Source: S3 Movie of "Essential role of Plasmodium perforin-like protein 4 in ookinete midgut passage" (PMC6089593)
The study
The authors disrupt the gene for PPLP4, a protein of the pore-forming MACPF family, in the rodent malaria parasite Plasmodium berghei. They examine what the protein does in the ookinete, the crescent-shaped invasive stage that forms from the zygote in the mosquito midgut.

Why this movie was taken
It is part of a motility assay comparing wild-type and mutant ookinetes. This file shows the mutant, pplp4(-); S2 Movie is the wild-type counterpart. Ookinetes were cultured in vitro, mixed with Matrigel and filmed live. The picture is a single greyscale panel that looks like transmitted light, with no fluorescent marker mentioned. The paper does not identify the round bright objects in the field. One frame was taken every 5 s; the printed clock runs from 00:00 to 13:15 (min:s) over 160 frames. Scale bar 5 µm.

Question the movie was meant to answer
What does an ookinete lacking PPLP4 do in Matrigel over time, in terms of position, shape and speed, if anything changes?

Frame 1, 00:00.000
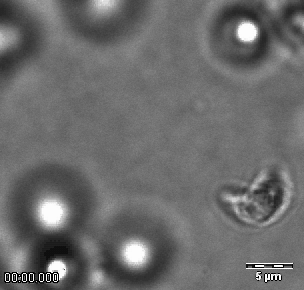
The mutant ookinete lies strongly bent in the Matrigel, its two ends drawn up around a notch so that the cell spans only about 8 µm. The slender arm has a bright core and dark rim, the broad arm a dark, granular core and bright rim. Transmitted light shows such opposite contrast on the two sides of focus, so the arms probably lie at different depths and the bend may be partly a three-dimensional curve seen in projection. Some of the darkness in the broad part may be haemozoin pigment inherited from the blood stage. The continuous outline suggests the cell is intact, but one frame cannot show whether it is gliding or which end is apical.

In ookinetes generally, subpellicular microtubules and the inner membrane complex under the plasma membrane maintain the crescent. Micronemes at the apical end secrete adhesins such as CTRP, which grip the surroundings. Myosin A, anchored in the pellicle, drives actin linked to these adhesins rearward, so the parasite advances without cilia or crawling protrusions. In the mosquito, this carries it to and through the midgut epithelium.

PPLP4 belongs to a pore-forming family whose members are expected to act on membranes, perhaps those of host cells. Matrigel offers a matrix to grip but no epithelium to breach, so the assay tests whether the motor and adhesion machinery works without PPLP4. The round, refractile bodies nearby are unidentified, possibly blood cells or other rounded cells from the culture.

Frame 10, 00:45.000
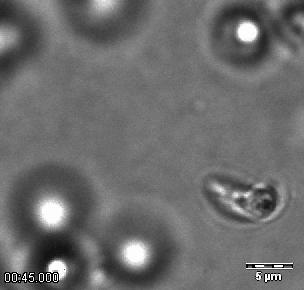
The mutant ookinete is moving under its own power, so losing PPLP4 has not silenced the motor. The slender arm advances about 2 µm while the surrounding round bodies stay put, which rules out drift. It barely moves for the first 20 s, then pushes forward at roughly 4-5 µm/min.

As the slender arm lengthens, the broad arm shortens toward the notch, and by 00:45 its end is a round, dark disc, probably a steeply inclined rear seen nearly end-on. The notch shifts by only about 0.7 µm, so the body seems to feed through a nearly fixed place. It also marks where the bright-cored arm meets the dark-cored one, so the cell is probably passing through the focal plane there. This fits gliding, with adhesins held by the matrix while myosin A moves the pellicle forward past them along a curved track that also runs in depth. The slender end is therefore probably apical and leading.

Simple straightening, or rotation of the rear in depth, could explain some of the shape change, and a local grip site or tight gap in the gel could also hold the bend in place. Continued displacement of the whole cell would confirm gliding.

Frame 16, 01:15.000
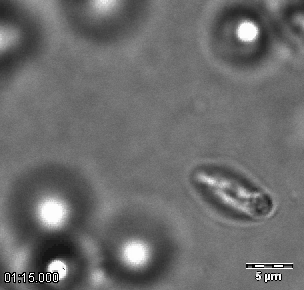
The mutant ookinete keeps gliding and now carries most of its body along one nearly straight axis. Its leading end advances about 1.5 µm in 30 s, a steady pace of roughly 3 µm/min without the earlier pause and somewhat slower than the preceding push. The pigmented rear follows by less than 1 µm, moving mostly in the second half. That whole-cell displacement strengthens the case for gliding over simple straightening.

The cell's apparent length grows by about 1 µm, but it is probably not stretching, because the pellicle's microtubules resist that. The rear disc shrinks and loses its dark-cored contrast around 01:05, as expected if the inclined rear is being drawn up to the focal plane behind the front. Part of the added length is then a foreshortened rear coming level.

The notch flattens near its original place in the gel. That fits the body following its own curved track through the plane, though a local constriction or unbending could contribute.

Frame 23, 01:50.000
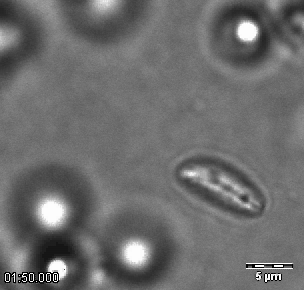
The mutant ookinete keeps gliding without pausing, its leading end advancing about 1.6 µm in 35 s (just under 3 µm/min, close to its previous pace). The rear follows by about 0.7 µm while the surrounding bodies stay put, so the motor is still carrying the whole cell through the gel.

The parasite is probably levelling as it advances. Its dark, granular rear cap shrinks over the first 25 s or so and gives way to a tapered end with one compact dark spot just ahead of it, probably clustered haemozoin. By 01:50 front and rear share the same bright-cored, dark-rimmed contrast, so the whole body now appears to lie on one side of the focal plane. Pigment is unlikely to vanish this fast, which supports a change in depth and tilt over a change in content.

The notch is now gone, leaving a smooth body about 10 µm long, with one side more convex. The mutant thus retains a gently curved ookinete shape. A roll about its long axis, as in the corkscrew gliding known from other ookinetes, could contribute, but no full turn is visible yet.

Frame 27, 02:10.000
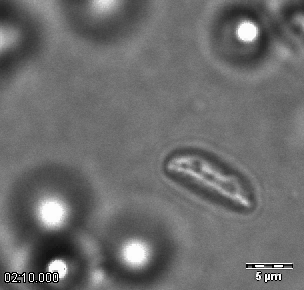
The mutant ookinete speeds up and now carries its whole body along. The leading end advances about 1.4 µm in 20 s (roughly 4 µm/min), close to its first push, and the rear follows by about 1 µm, faster in the second half. Length stays near 10.5 µm and the heading holds along the long axis, so the cell has probably almost finished levelling and this is mainly forward gliding.

The parasite also appears to be rolling partway about its long axis. The rear pigment spot shifts toward the convex side and loses its sharp contrast, small dark granules become visible near the leading end, and the outline turns more D-shaped, with one side nearly straight. That strengthens the corkscrew idea, since adhesins driven rearward along an oblique path would turn the cell as it advances. The granules also move ahead of the outline by roughly 0.6 µm, so residual pitching or cytoplasmic movement may contribute. No full turn is seen.

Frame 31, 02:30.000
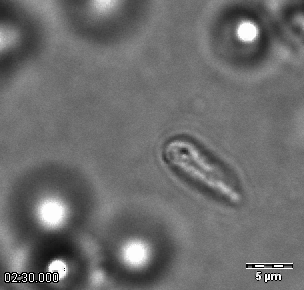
The mutant ookinete is turning as it glides, and its advance slows late in the interval. Its long axis swings by nearly 10° during the first 5-10 s, when the leading end makes most of its progress and then slows. The rear keeps following, about 1.6 µm over 20 s (almost 5 µm/min on average), but it also slows. The motor and adhesion cycle therefore still works without PPLP4.

The apparent length falls by almost 1 µm, the leading end becomes blunter, and its bright core fades to roughly half its former contrast while the rear keeps its own. The surrounding bodies hold their focus, so the microscope was not refocused. The front is probably approaching the focal plane as it steers in depth, and part of the apparent slowing may be movement up or down through the gel.

The D-shaped outline gives way to a more symmetric one, and a compact dark spot, probably haemozoin, sharpens about 2 µm behind the front. Both changes fit further rolling of a curved cell, which would also redirect its heading. In Matrigel, wild-type ookinetes move on a left-handed helix (PMC4286792); pigment clustering could explain the spot alone, and a full turn is still not demonstrated.

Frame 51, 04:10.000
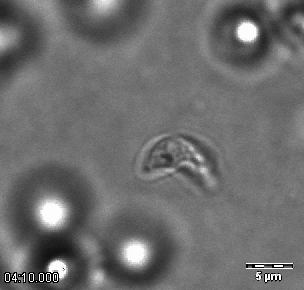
The mutant ookinete is making a sharp turn, with the front half swinging around and passing through the focal plane while the rear keeps feeding forward. The front nearly stalls for the first 35 s, then from about 03:20 emerges as a lobe to one side and pushes out. Both ends travel about 3-3.5 µm in 100 s (roughly 2 µm/min), so the motor still works without PPLP4, only more slowly than on the straighter run.

The front's contrast reverses at about 03:20, from bright core and dark rim to dark core and bright rim, whereas the rear keeps the old pattern. Front and rear therefore probably lie on opposite sides of the focal plane, and the stall was largely movement in depth. From about 03:35 the notch between the two patterns stays within roughly 0.5 µm in the gel while the front lengthens beyond it and the rear shortens toward it. The body is probably following its leading end along a three-dimensional curve that crosses the plane there. A local grip site could also fix the bend, but nothing in the movie reports one.

The pigment travels with the front half. The span is back to about 8 µm, as at the start. A curved cell on a helical path would look like this, though real bending of the pellicle cannot be separated in one focal plane.

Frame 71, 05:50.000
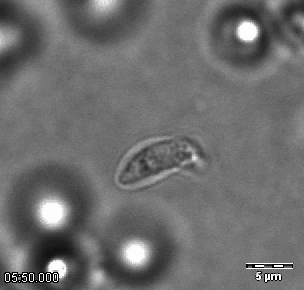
The mutant ookinete is completing its turn by feeding its body around the bend, with no pause in gliding. Front and rear each advance about 2.6 µm in 100 s (roughly 1.6 µm/min), slightly slower than before but unusually even. The notch shifts by only about 0.5 µm, while the body ahead of it lengthens from about 4 to 7 µm and the rear arm shortens from about 4 to just over 2 µm. Simple unbending would not move both ends along the body's path like this.

The dark-cored, bright-rimmed contrast spreads rearward along the cell as each part passes the notch, until only a short tail keeps the opposite pattern. Successive parts of the body therefore probably cross the focal plane at the same place, each following the track of the part ahead. The cell shows no clear waist at the notch and its convex side stays smooth, so a tight, ring-like gap in the gel is unlikely. A one-sided adhesion or stiff edge remains possible but is not needed to explain the bend.

The main pigment cluster keeps roughly 3 µm behind the tip, so it travels with the cell, but it looks less compact, and a second dark spot emerges near the rear as that region changes depth. The front is again a smooth taper.

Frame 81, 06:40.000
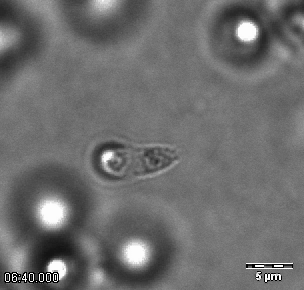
The mutant ookinete clears the bend and then steers its front through the focal plane again, still gliding. It barely advances for the first 15 s (about 1 µm/min). Between 06:05 and 06:25 the front pushes ahead at roughly 5-6 µm/min along the body axis, and the axis swings by almost 15° between about 06:15 and 06:30. The notch disappears during that swing, and by 06:40 the rear has passed its former position. Whether anything in the gel had held the rear cannot be told.

The front then nearly stalls in projection, while the rear speeds up to about 6 µm/min and carries its pigment spot with it. Within about 10-15 s, around 06:20, the front switches from a dark core and bright rim to a cap with a bright crescent and dark rim, whereas the body behind keeps its dark core. The surrounding bodies do not change focus, so the front itself has probably crossed the plane and now points steeply in depth, seen partly end-on. That also explains the drop in apparent length to about 9 µm better than true rounding-up or contraction; the slight waist may be where the body crosses the plane.

The front has now crossed in both directions, about 3 min apart, while its heading swung one way and then back. A helical path without PPLP4 is a good fit, although no complete rotation is visible.

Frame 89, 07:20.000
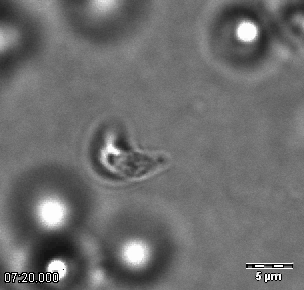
The mutant ookinete starts another sharp turn after a brief near-stall. Until about 06:50 neither end moves much. The front then emerges sideways as a lobe, reaching roughly 2 µm farther by 07:20, mostly after 06:55 (about 4-5 µm/min). The rear follows by about 1 µm in the last 20-25 s, so the motor and adhesions still engage without PPLP4.

The new lobe stays blurred, with a bright core and dark rim, while the rear stays sharp, with a dark core and bright rim. The front has therefore probably moved well to one side of the focal plane rather than rounded up, and the stall was largely travel in depth. The body curves around a notch that stays almost fixed in the gel, as at the earlier bends, and again the notch marks the change of contrast. Passage along a curved three-dimensional track would produce this; a grip site or gel edge could contribute but is not visible.

The pigment-rich region advances about 2 µm, more than the rear tip, while the tail narrows and a small dark spot becomes visible in it. Rolling or levelling of the tail probably explains this, though cytoplasm could be shifting forward as the cell bends.

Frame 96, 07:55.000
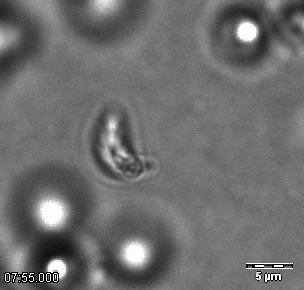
The mutant ookinete keeps feeding its body around the new bend, so the motor still pulls the rear along without PPLP4. Front and rear each advance about 1.5 µm in 35 s (roughly 2.5 µm/min), steadily apart from a small lag at the start. The front half lengthens along its new heading as the rear arm shortens to a small knob, which pure unbending would not produce so evenly.

The notch is less fixed than at earlier bends, slipping about 1 µm toward the tail, while the convex side stays nearly in place. This suggests the curved body is sliding along its own track, with the bend passing backward along the cell.

The rear spot moves with the tail, but the main pigment shifts little and packs into the bend. Local crowding of cytoplasm is possible, as is rolling or tilting. A neck now separates the tail knob from the pigmented body; a tight gap in the gel could squeeze it, though a tilted tail could look similar. The front remains blurred, so it is probably still outside the focal plane.

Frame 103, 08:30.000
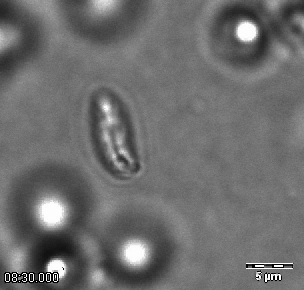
The mutant ookinete finishes the bend by drawing its tail knob into line with the rest of the body. The front advances fairly steadily, about 1.9 µm in 35 s (roughly 3 µm/min). The knob moves in by nearly 2 µm, mostly in the first 15 s (above 4 µm/min), then slows as it merges with the body outline. The motor therefore still brings the rear around a tight turn without PPLP4.

The notch and neck are gone and the once-concave side is nearly straight, so the neck was a passing feature, not lasting damage to the pellicle. From about 08:10 the rear exchanges its dark core for the bright core and dark rim that the front has kept throughout. The tail has therefore probably crossed to the front's side of the focal plane, and the whole cell is now more nearly level. The tail's alignment fits this passage; no separate grip on it can be seen.

The front swings slightly away from the old inner side but stays as strongly out of focus as before. The convex rear margin hardly moves, so unbending probably contributes alongside gliding. The pigment cluster looks smaller and more divided, consistent with partial rolling, but no full turn is visible.

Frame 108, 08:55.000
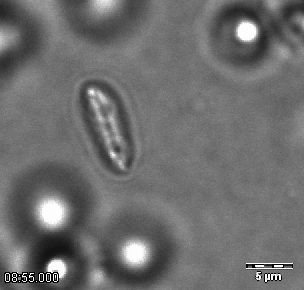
The mutant ookinete leaves the bend on a nearly straight heading, so gliding resumes without PPLP4 once the tail is in line. Its front advances about 1.5 µm in 25 s (roughly 3.5 µm/min), most clearly in the last 10 s. The rear margin follows by only about 0.5 µm, mostly in that same late phase, and the long axis swings by about 5°.

Apparent length rises from about 10 to 10.7 µm. The parasite is probably finishing its levelling and unbending rather than stretching, because internal detail sharpens at the front and the last trace of the tail knob gives way to a smooth taper. Part of the front's apparent advance may therefore be levelling.

The main pigment spot moves forward about 1.3 µm, with a late jump, and becomes smaller and rounder. It outpaces the rear margin, so partial rolling, tilt or cytoplasmic shift probably adds to its travel. The regained elongated form shows that repeated bending has not visibly damaged the pellicle; a full turn is still not seen.

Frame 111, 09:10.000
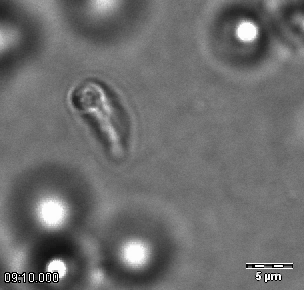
The mutant ookinete begins another turn, its front swinging aside and toward the focal plane while the motor keeps drawing the rear forward. The rear moves in by about 1.5 µm in 15 s, roughly 6 µm/min and among the fastest travel so far. The front barely advances along the old heading but shifts sideways by about 1 µm, and by 09:05 it forms a rounded cap with a small notch on its inner side. Rapid gliding and turning thus both persist without PPLP4.

The apparent length falls from about 10.8 to 9.5 µm. The cap loses its bright core and shows a dark, ring-like interior, with a bright rim at its outer edge by 09:10, while the rear keeps its bright core. This is the reverse of the cap at 06:40, which had a bright crescent and dark rim, and it matches the turn near 03:20. The front is therefore probably passing through the focal plane in the opposite direction to 06:40, partly seen end-on; true contraction is less likely. The tail spot fades and the tail tip blurs, so the rear is probably inclined or rolling too.

The recurrence of this crossing almost 6 min after the one near 03:20 fits corkscrew gliding of a curved cell, though bending at a new grip site remains possible.

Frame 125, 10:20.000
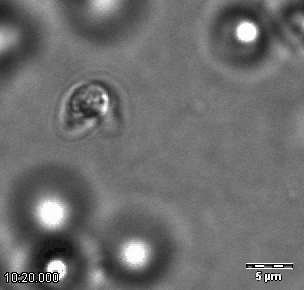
The mutant ookinete turns the swing begun at 09:10 into a near-hairpin in projection, with its front coming back alongside the tail as the motor feeds body through the bend. A lobe appears on the inner side of the rounded cap by 09:20 and pushes out about 2-2.5 µm by 10:20 (just over 2 µm/min). The rear follows by about 2.5 µm, at roughly 3 µm/min at first and about half that after 09:35. The outer side of the bend barely shifts.

Apparent length falls to about 6.5 µm, but the lobe lengthens as the tail shortens, favouring body transfer around the bend over rounding-up or collapse. The front's contrast reverses fully by about 09:30, to a dark core and bright rim, while the blurred tail keeps its bright core. Front and tail therefore probably lie on opposite sides of the focal plane, and the circular outline between them is the body passing steeply through it, seen partly end-on. Pigment darkens along the inner bend from 09:45, through crowding, rolling or this end-on view.

The loop is thus probably wider in three dimensions than it looks, and it fits a curved cell gliding on a helical path better than a body folded flat. A local grip or gel obstacle could still tighten it. Without PPLP4 the motor keeps pulling.

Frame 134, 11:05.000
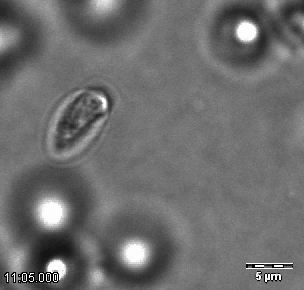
The mutant ookinete comes out of its apparent hairpin, gliding back on a nearly reversed heading while the motor draws the last of the tail around the bend. The front advances just over 2 µm in 45 s (roughly 3 µm/min), fairly steadily. The blurred tail arm shortens, is barely visible by 10:50 and is gone by 11:00, as the notch flattens into a nearly straight side. Without PPLP4, the parasite therefore still completes the turn.

Apparent length recovers from about 6.5 to nearly 9 µm, so the compact shape at 10:20 was a passing projection of the curved body, not collapse. By about 11:00 the rear is losing the bright core it has kept since about 08:10 and starting to match the dark-cored, bright-rimmed front. The tail is therefore probably crossing the focal plane behind the front, along the same track. Its cap shifts by under 1 µm and still carries a bright crescent, so the last part is still inclined, and unbending probably contributes.

The dark pigment at the inner bend spreads into a thin band along the straightened side, which fits relief of crowding or partial rolling. No full rotation is visible.

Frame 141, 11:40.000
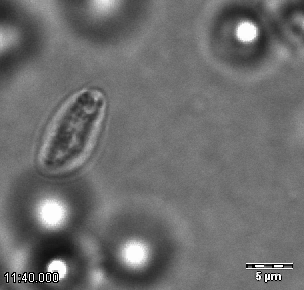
The mutant ookinete glides on out of the hairpin while its tail levels into the focal plane. The leading end advances about 1.7 µm in 35 s (roughly 3 µm/min), mostly before 11:30, then slows. The rear margin moves only about 0.5 µm, and apparent length rises from about 9 to a little over 10 µm. The pellicle is unlikely to stretch that much. The rear's dark rim and bright crescent also fade steadily as granules and a small ring-like structure sharpen there, supporting the earlier reading of a tilted tail.

The long axis swings by nearly 10°, and the dark band along the formerly inner side breaks into granules spread along both flanks. Partial rolling of a curved cell could do both, but so could levelling, and no full turn is seen.

The front now overlaps the blurred margin of a round body that does not move. They probably lie at different depths, so contact is not established as the cause of the slowing.

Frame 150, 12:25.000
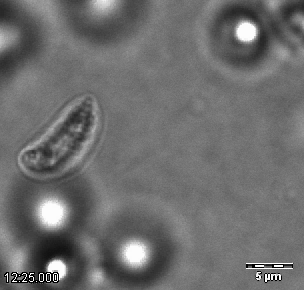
The mutant ookinete bends into a new turn while its motor keeps carrying the whole body forward. The front advances about 2.3 µm in 45 s (roughly 3 µm/min), near 2 µm/min until 12:00 and above 3 µm/min after that, so the slowing before 11:40 was temporary. The rear follows by about 1 µm, mostly after 12:10.

From about 12:10 the front veers away from the round body and the opposite flank becomes concave, so the long axis swings by more than 10°. Span stays near 10 µm, and the rear narrows to a taper, restoring a clear crescent without PPLP4. Deflection by that body is possible, but a depth difference would prevent contact.

The rear's ring-like structure disappears as it tapers, while similar detail sharpens in the blunt front. Partial rolling that brings the crescent's curve into view would explain this and redirect gliding, though true bending probably contributes. The compact pigment stays about 3-3.5 µm behind the tip and follows the curved path, so it is carried with the cell.

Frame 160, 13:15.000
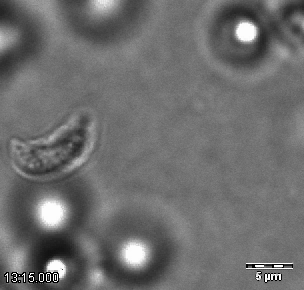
The mutant ookinete curls further into its turn, still gliding as the movie ends. The front travels about 2 µm in 50 s, at just over 3 µm/min until 12:50 and then nearer 2 µm/min. The rear follows by about 1.5 µm, also slowing late. The convex flank stays almost in place, so the cell seems to slide along its own curved track, as at earlier bends.

The front veers toward the concave side and sharpens to a small beak as that side deepens. The long axis swings about 20° and the span falls to roughly 8.5 µm. The front's reversed contrast weakens almost to nothing while the rear blurs, so the front is probably approaching the focal plane again as the rear tilts away. Rolling that brings the crescent's curve into view, plus true bending, would explain the shape.

Over 13 min, this parasite keeps its motor and adhesion working without PPLP4, pausing only briefly. Its front has crossed the focal plane at about 03:20, 06:25 and 09:30, in alternating directions, while its heading swung from side to side in step. That is roughly two cycles of about 6 min and strong indirect evidence for a helical path, although no surface mark shows the cell rolling. A role in breaching the midgut epithelium remains possible but is untested here.

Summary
Ookinetes glide by gripping the matrix with secreted adhesins and pulling them rearward with actin and myosin A under the pellicle, whose microtubules maintain the crescent. That mechanism comes from other work; this movie shows only its output. The pplp4(-) ookinete starts bent around a notch (00:00), with its two arms probably on opposite sides of the focal plane. From about 00:20 it feeds out of the bend, levels and speeds up to 4-5 µm/min, becoming a smooth, elongated cell by 02:10. It then alternates runs with sharp turns: a bend at 03:20-06:25, another at 06:50-08:30, a brief run, and an apparent hairpin at 09:10-11:00. In each, the body passes around a nearly fixed or slowly slipping bend, contrast reverses there, and the cell re-elongates. The front changes sides of the focal plane at about 03:20, 06:25 and 09:30, and the heading swings from side to side in step, so the path is probably a helix with about two turns in 13 min. It ends as a clear crescent, still gliding (13:15). The surrounding round bodies stay in place and in focus, which rules out drift and refocusing.

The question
The mutant ookinete keeps gliding through Matrigel for the whole 13 min. Its body moves about 22 µm from start to finish, along a projected path of roughly 28 µm. That averages about 2 µm/min, with near-stalls and bursts of about 6 µm/min but no lasting decline; the front's winding path is longer, roughly 40 µm. Its apparent shape cycles between elongated (02:30), bent (07:20), compact (10:20) and crescent (13:15), always reversibly, and much of this is probably a curved cell seen from changing angles. The single wild-type cell in S2 Movie, tracked the same way for the same time, moved about 14 µm along roughly 17 µm (about 1.3 µm/min), and it too bends and reverses contrast. This mutant therefore glides at least as well as that one wild-type cell, so PPLP4 is not required for gliding. One cell each cannot show that average speeds are equal, and both are slower than the roughly 6-10 µm/min published for wild type in Matrigel (PMC4286792), where conditions may differ. Movement in depth makes these speeds minimum estimates. Invasion is not tested.

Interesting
1. The bend stays nearly fixed in the gel while the body passes through it (03:35-06:25, and with some slip 07:20-08:30). It coincides with the line where contrast reverses, so it is probably where the cell's curved track crosses the focal plane (moderate to high confidence). A discrete adhesion site or a stiff gel edge is not excluded. Labelled CTRP, traction measurements with embedded beads, or varied gel density could separate these.

2. Depth and heading oscillate together with a period near 6 min, so the cell advances roughly 10-11 µm per cycle. Wild-type ookinetes in Matrigel follow a left-handed helix with a pitch of 12.6 ± 4.2 µm and a period of 1.6 min (PMC4286792), so this mutant appears to keep a similar geometry at lower speed (moderate confidence). The movie cannot give handedness, because it does not show which contrast lies above focus, and no surface mark shows rolling. Fast volumetric imaging with a marker on one side of the pellicle would test it, in wild type too.

3. The front often slows or nearly stalls in projection while the rear catches up (02:30, 06:40, 09:10), and a sideways lobe follows. These stalls fall close to the front's crossings of the focal plane, so travel in depth probably explains much of them. Adhesion cycles that load and release could add to it (low confidence). Three-dimensional tracking of both ends, with actin perturbed at low dose, would distinguish them.

